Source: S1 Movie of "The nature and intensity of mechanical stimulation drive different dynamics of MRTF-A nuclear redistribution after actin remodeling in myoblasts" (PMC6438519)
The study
The authors apply local force (magnetic tweezers) or global strain (stretchable substrate) to C2C12 mouse myoblasts and test how actin and the location of MRTF-A respond over minutes to two hours. MRTF-A is a cofactor of the transcription factor SRF; it binds actin monomers and can be found in the cytoplasm or the nucleus.

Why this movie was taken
It belongs to the local-force experiments. A live cell expressing MRTF-A-GFP (green, shows where MRTF-A is) carries fibronectin-coated 4.5 µm magnetic beads, added 30 min beforehand. An electromagnet tip applied about 1 nN per bead for 125 s, then released for 125 s, six times, about 25 min in all. Single green channel, 20x air objective; the paper says that beads appear black in the matching figure. Seven frames; printed clock from 0 min to 22 min. Exactly how each frame lines up with the force steps is not stated. Scale bar 20 µm.

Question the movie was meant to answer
Does the distribution of MRTF-A-GFP within the cell change during repeated local force, and if so, how and when?

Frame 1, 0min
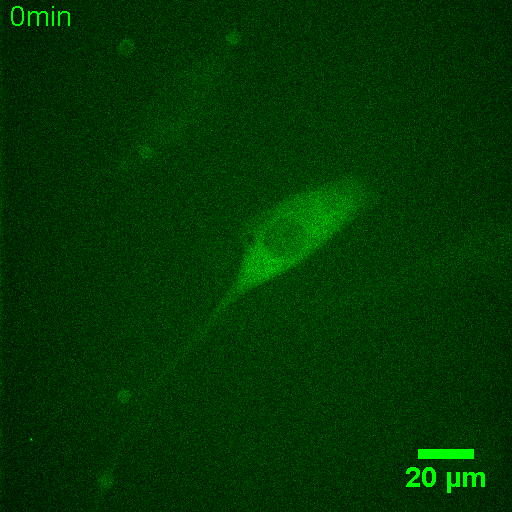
This C2C12 myoblast is holding most of its MRTF-A in the cytoplasm: MRTF-A-GFP fills the spindle-shaped cell body and thins out along a long trailing process, while the oval nucleus, about 15 µm long, stands out as a darker area. It is not as dark as the surroundings, so it may hold a little MRTF-A, though cytoplasm above and below it also contributes light in a 20x image.

From other work, MRTF-A shuttles continuously. G-actin bound to its RPEL domain competes with importin for the nuclear import signal and cooperates with export, so a cell rich in monomers keeps it outside (PMC4963197). When filaments assemble and monomers fall, MRTF-A accumulates in the nucleus and drives SRF target genes, including cytoskeletal and muscle genes. The cytoplasmic state here therefore suggests ample free G-actin, although actin itself is not labelled.

Fibronectin on the beads should engage integrins, so pulling loads the cortical actin locally. Faintly glowing round bodies about 5 µm wide fit the beads: one sits on the far end of this cell's process, and others at the rim of a dim neighbouring cell. A dark notch beside the nucleus does not glow as they do, and may be a gap or fold in the cell edge. The experiment asks whether repeated pulls of about 1 nN shift the actin balance enough to move MRTF-A into the nucleus, and how fast. The measure to follow is nuclear signal relative to cytoplasm, since that ratio is less sensitive to bleaching than brightness alone.

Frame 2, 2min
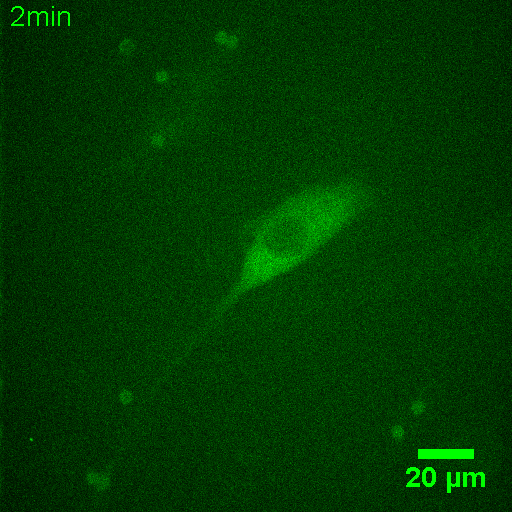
The myoblast is still keeping MRTF-A in its cytoplasm after about two minutes, roughly the length of one force step. The nucleus remains clearly darker than the cytoplasm around it, and the ratio between them has not risen: the cytoplasm is almost as bright as at the start and the nucleus slightly dimmer. Nothing here indicates import, and so small a drop is not evidence for export.

Force is probably being applied by now: several new bead-sized bodies have appeared, as magnetic beads would when pulled or carried by flow, which supports the earlier guess that they are beads. A second one has joined the body at the far end of this cell's process, and others have reached the rim of the dim neighbour, so some of the load may fall on this cell through its process rather than its body. The dark cleft beside the nucleus is still there.

The cell keeps its spindle shape and process, so any early actin response is too local to alter its form much. From other work, MRTF-A import follows a fall in G-actin, so a delay of minutes would be unsurprising; this frame cannot show whether actin has begun to assemble.

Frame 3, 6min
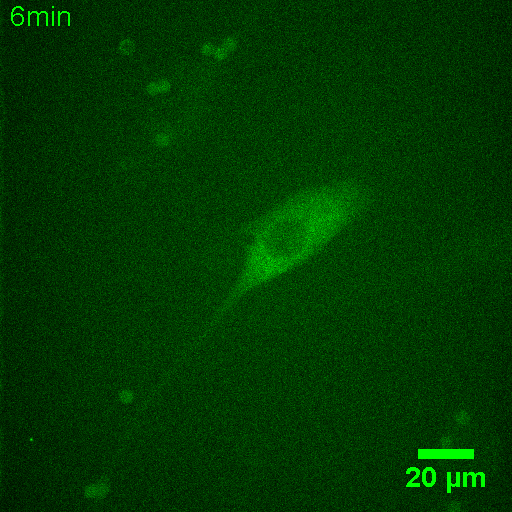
The myoblast still excludes most MRTF-A from its nucleus at six minutes, when the protocol should be in its second force step if the clock began with the first pull. The nucleus remains darker than the cytoplasm on both sides, at about the same ratio as at two minutes, because both compartments have dimmed together as bleaching would make them. One or two pulls have not visibly overcome G-actin's retention of MRTF-A, though a small actin response could go undetected here.

The dark cleft at the cell edge beside the nucleus persists. It stays as dark as the surroundings while the bead-sized bodies glow, so it is better read as a fold or gap in the cell edge than as a bound bead.

The bodies at the rim of the dim neighbour have gathered into a pair and a group of three, as magnetised beads do, while others stayed put; the pair at the far end of this cell's process has shifted outward by several micrometres. The myoblast keeps its spindle shape and process, with no strong contraction.

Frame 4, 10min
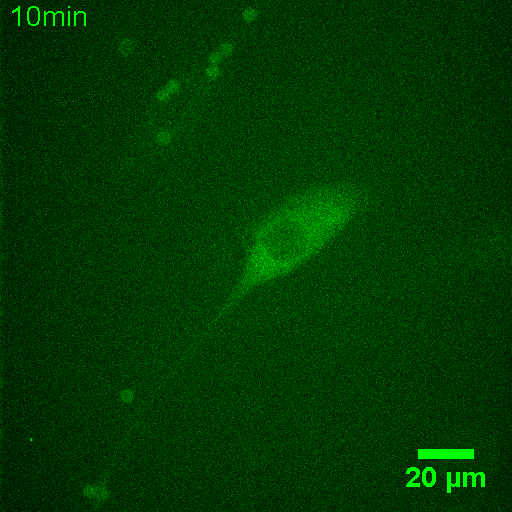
The myoblast still holds most of its MRTF-A in the cytoplasm at ten minutes, after probably two or more pulls. The nucleus remains darker than the cytoplasm around it. The difference has narrowed a little, again mostly because the cytoplasm is dimmer, leaving the ratio within the range seen since the start. A small amount of import is possible, but a clear rise in nuclear signal is still needed to show it. If G-actin is falling near loaded adhesions, the drop has probably not yet depleted the cell-wide pool enough to release much MRTF-A.

The beads on the dim neighbour now form a pair and a short chain tilted along a similar axis. Magnetised beads would do this in a shared field, but the axis is also close to the neighbour's own long axis, so attachment along that cell could give the same pattern and it does not show whether the magnet is on. The cleft beside this cell's nucleus persists. The cell body has become more compact, about 5 µm shorter than at the start, with small losses at both ends; its process persists. This is a modest shape change and could be early contraction or weakening of the fixed ends.

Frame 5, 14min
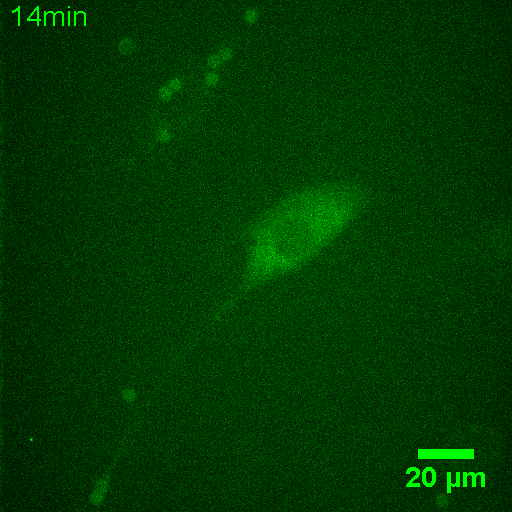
The myoblast's nuclear exclusion of MRTF-A is now weakening, though it has not been lost: at 14 minutes the nucleus is still visible as a darker oval, but its border with the cytoplasm is less distinct than at ten minutes. The nuclear signal has risen by roughly 10-20% while the cytoplasm kept dimming, bringing nucleus to cytoplasm from about 0.7 to nearly 0.9. Bleaching cannot do that, so this is probably the first import, as would follow if actin assembly lowers free G-actin and unmasks MRTF-A's import signal. The rise is small, and cytoplasm thickening over the nucleus could contribute. The printed times so far (2, 6, 10 and 14 min) match the ends of successive 125 s pulls, so this may be the end of the fourth.

The cell is also changing shape: the tapered rear has drawn in by about 5 µm since the start while the body has grown slightly broader, as a cell does when it rounds up. The beads nearby stay as sharp as before, so the softened cell edge more likely reflects the cell lifting or thickening than lost focus. The bead pair at the far end of the process has swung to lie along it, while the groups on the dim neighbour largely keep their arrangement, so clusters can persist and do not report when the magnet is on.

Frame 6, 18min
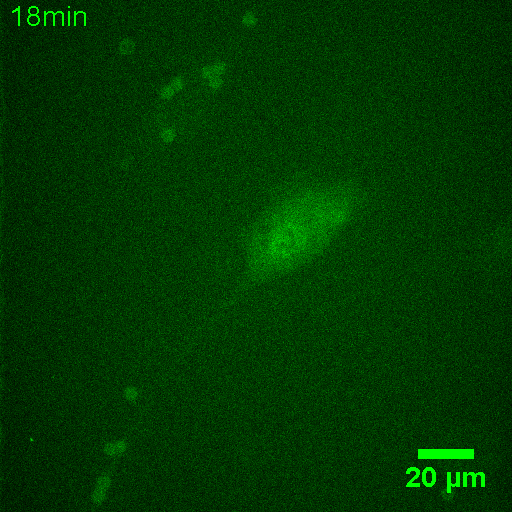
The myoblast has now moved MRTF-A into its nucleus: between 14 and 18 minutes, probably by the end of the fifth pull, the oval that had been darker than the cytoplasm became the brightest part of the cell, rising by about two thirds to roughly 1.7 times the surrounding cytoplasm, while the cytoplasm on both sides dimmed. Bleaching or blur could erase the old contrast but should not reverse it, and the cell's total signal held steady, as relocation requires. Extra thickness over the nucleus could add some light, but it did not make the nucleus bright earlier. A small dark spot inside may be a nucleolus that excludes MRTF-A.

The weakened exclusion at 14 minutes now looks like the start of import. Probably, actin assembly lowered free G-actin enough to unmask MRTF-A's import signal and slow its export. The delay, then a switch within about four minutes, would fit a threshold in the monomer pool, but actin is unlabelled and there is no unpulled cell here to show that force was the cause. The relocation coincides with a change of form: the body is still elongated but shorter and broader, and its tapered rear has lost its sharp outline, so contraction or rounding is part of the same response or a parallel one. Two more beads have arrived on the far part of the process, which itself has faded.

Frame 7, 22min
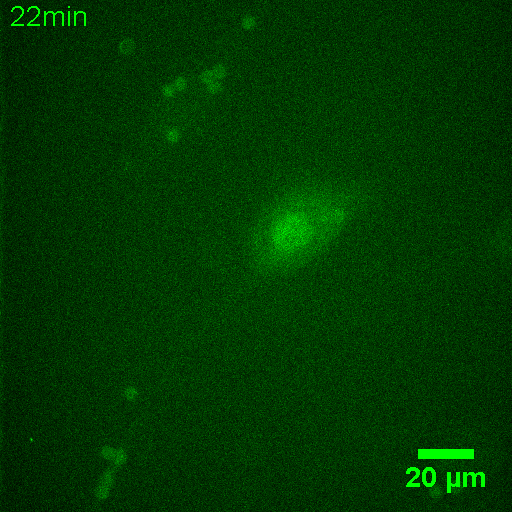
The myoblast has carried MRTF-A import further: its nucleus is now a compact, well-bounded bright body about 15 by 13 µm, matching the oval that excluded MRTF-A at the start, and shines at more than twice the level of the cytoplasm. Nuclear signal rose by another quarter while the surrounding cytoplasm dimmed slightly and the cell's total signal stayed nearly constant. This points to net redistribution from cytoplasm to nucleus, which bleaching alone would not produce. About 60% of the nuclear rise since 14 minutes was already present at 18, so the influx is continuing but slowing. The dark spot I suggested was a nucleolus is no longer distinct, so that reading is uncertain.

Probably G-actin has stayed low enough for import to outpace export. If the clock began with the first pull, a release fell within this interval, so one pause did not leave the shift reversed. The cell body is shorter than at the start, mostly through its rear, which has drawn toward the nucleus. The trailing process has faded close to background but can still be traced, with the beads still at its far end, so loss of MRTF-A signal from it is likelier than full retraction. Relocation thus came late, building mainly from 14 to 22 minutes, but force as its cause needs an unpulled control.

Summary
MRTF-A shuttles between cytoplasm and nucleus. From other work, G-actin binding masks its import signal and cooperates with export, so a fall in G-actin favours nuclear accumulation and SRF activity (PMC4963197). Fibronectin-coated beads should load the cortex through integrins, which could promote actin assembly, though actin is not labelled here. In another cell of this study, pulled by a bead, an F-actin reporter clearly ringed the bead by 2 min.

This myoblast kept MRTF-A largely cytoplasmic from 0 to 10 min, with a nucleus-to-cytoplasm ratio steady near 0.7. The ratio reached about 0.9 at 14 min, with the first small nuclear rise, then about 1.7 at 18 min and above 2 at 22 min, when MRTF-A filled a distinct nucleus about 15 µm long. Over the same 25 min the cell body shortened by roughly 8 µm and broadened, mainly as its tapered rear drew in. Its process faded but could still be traced.

The glowing round bodies, about 5 µm wide, fit magnetic beads by size and clustering, though they appear bright where the paper describes black beads. They sit mainly on a dim neighbouring cell and at the far end of this cell's process. The dark notch beside the nucleus does not glow and is probably not a bead, so no bead was securely identified on the cell body.

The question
Yes: MRTF-A-GFP redistributed from mainly cytoplasmic to mainly nuclear-enriched. The 0 to 10 min frames show nuclear exclusion, 14 min the onset, 18 min clear nuclear enrichment, and 22 min stronger enrichment. The printed times from 2 min on match the ends of the six pulls, so the switch probably fell between the fourth and fifth pulls, and the intervening releases did not visibly undo it.

The movie answers whether and roughly when clearly for this cell, but how only partly. Reversed contrast with a steady total signal from 14 to 22 min indicates net relocation, which bleaching alone cannot explain; bead sharpness argues against lost focus, although cell thickening could alter its apparent size. It cannot show that force or falling G-actin was the cause, because it has one expressing cell bright enough to score, no unpulled control, no actin label and no exact force timing. Another C2C12 cell in this study, stretched rather than pulled, changed MRTF-A state several times while followed, so a single shift could also be spontaneous.

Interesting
1. The myoblast seems to switch late and steeply, with little change for 10 min and then a roughly threefold rise in ratio within about 12. This could reflect a threshold in G-actin or accumulated signalling. Confidence is high for the delay in this cell and low for a threshold. Test by imaging MRTF-A with an actin reporter at shorter intervals, varying the number of pulls, with unpulled and illumination-only controls.

2. A cytoplasmic patch toward the broad end, along one edge, stays relatively bright at 18 and 22 min. It could be MRTF-A held in a local G-actin-rich pool, or simply thicker cytoplasm. Confidence is low. Test with confocal stacks, a volume marker and a G-actin probe.

3. The rear of the cell body draws in from the first minutes, before MRTF-A moves, and the process fades as the nucleus fills. Contraction and import could share an upstream signal such as Rho, or the rear could simply be losing adhesion. Confidence is moderate for the shortening, high for the fading and low for retraction of the process, whose far beads remain. Test with a membrane marker, and by inhibiting myosin.

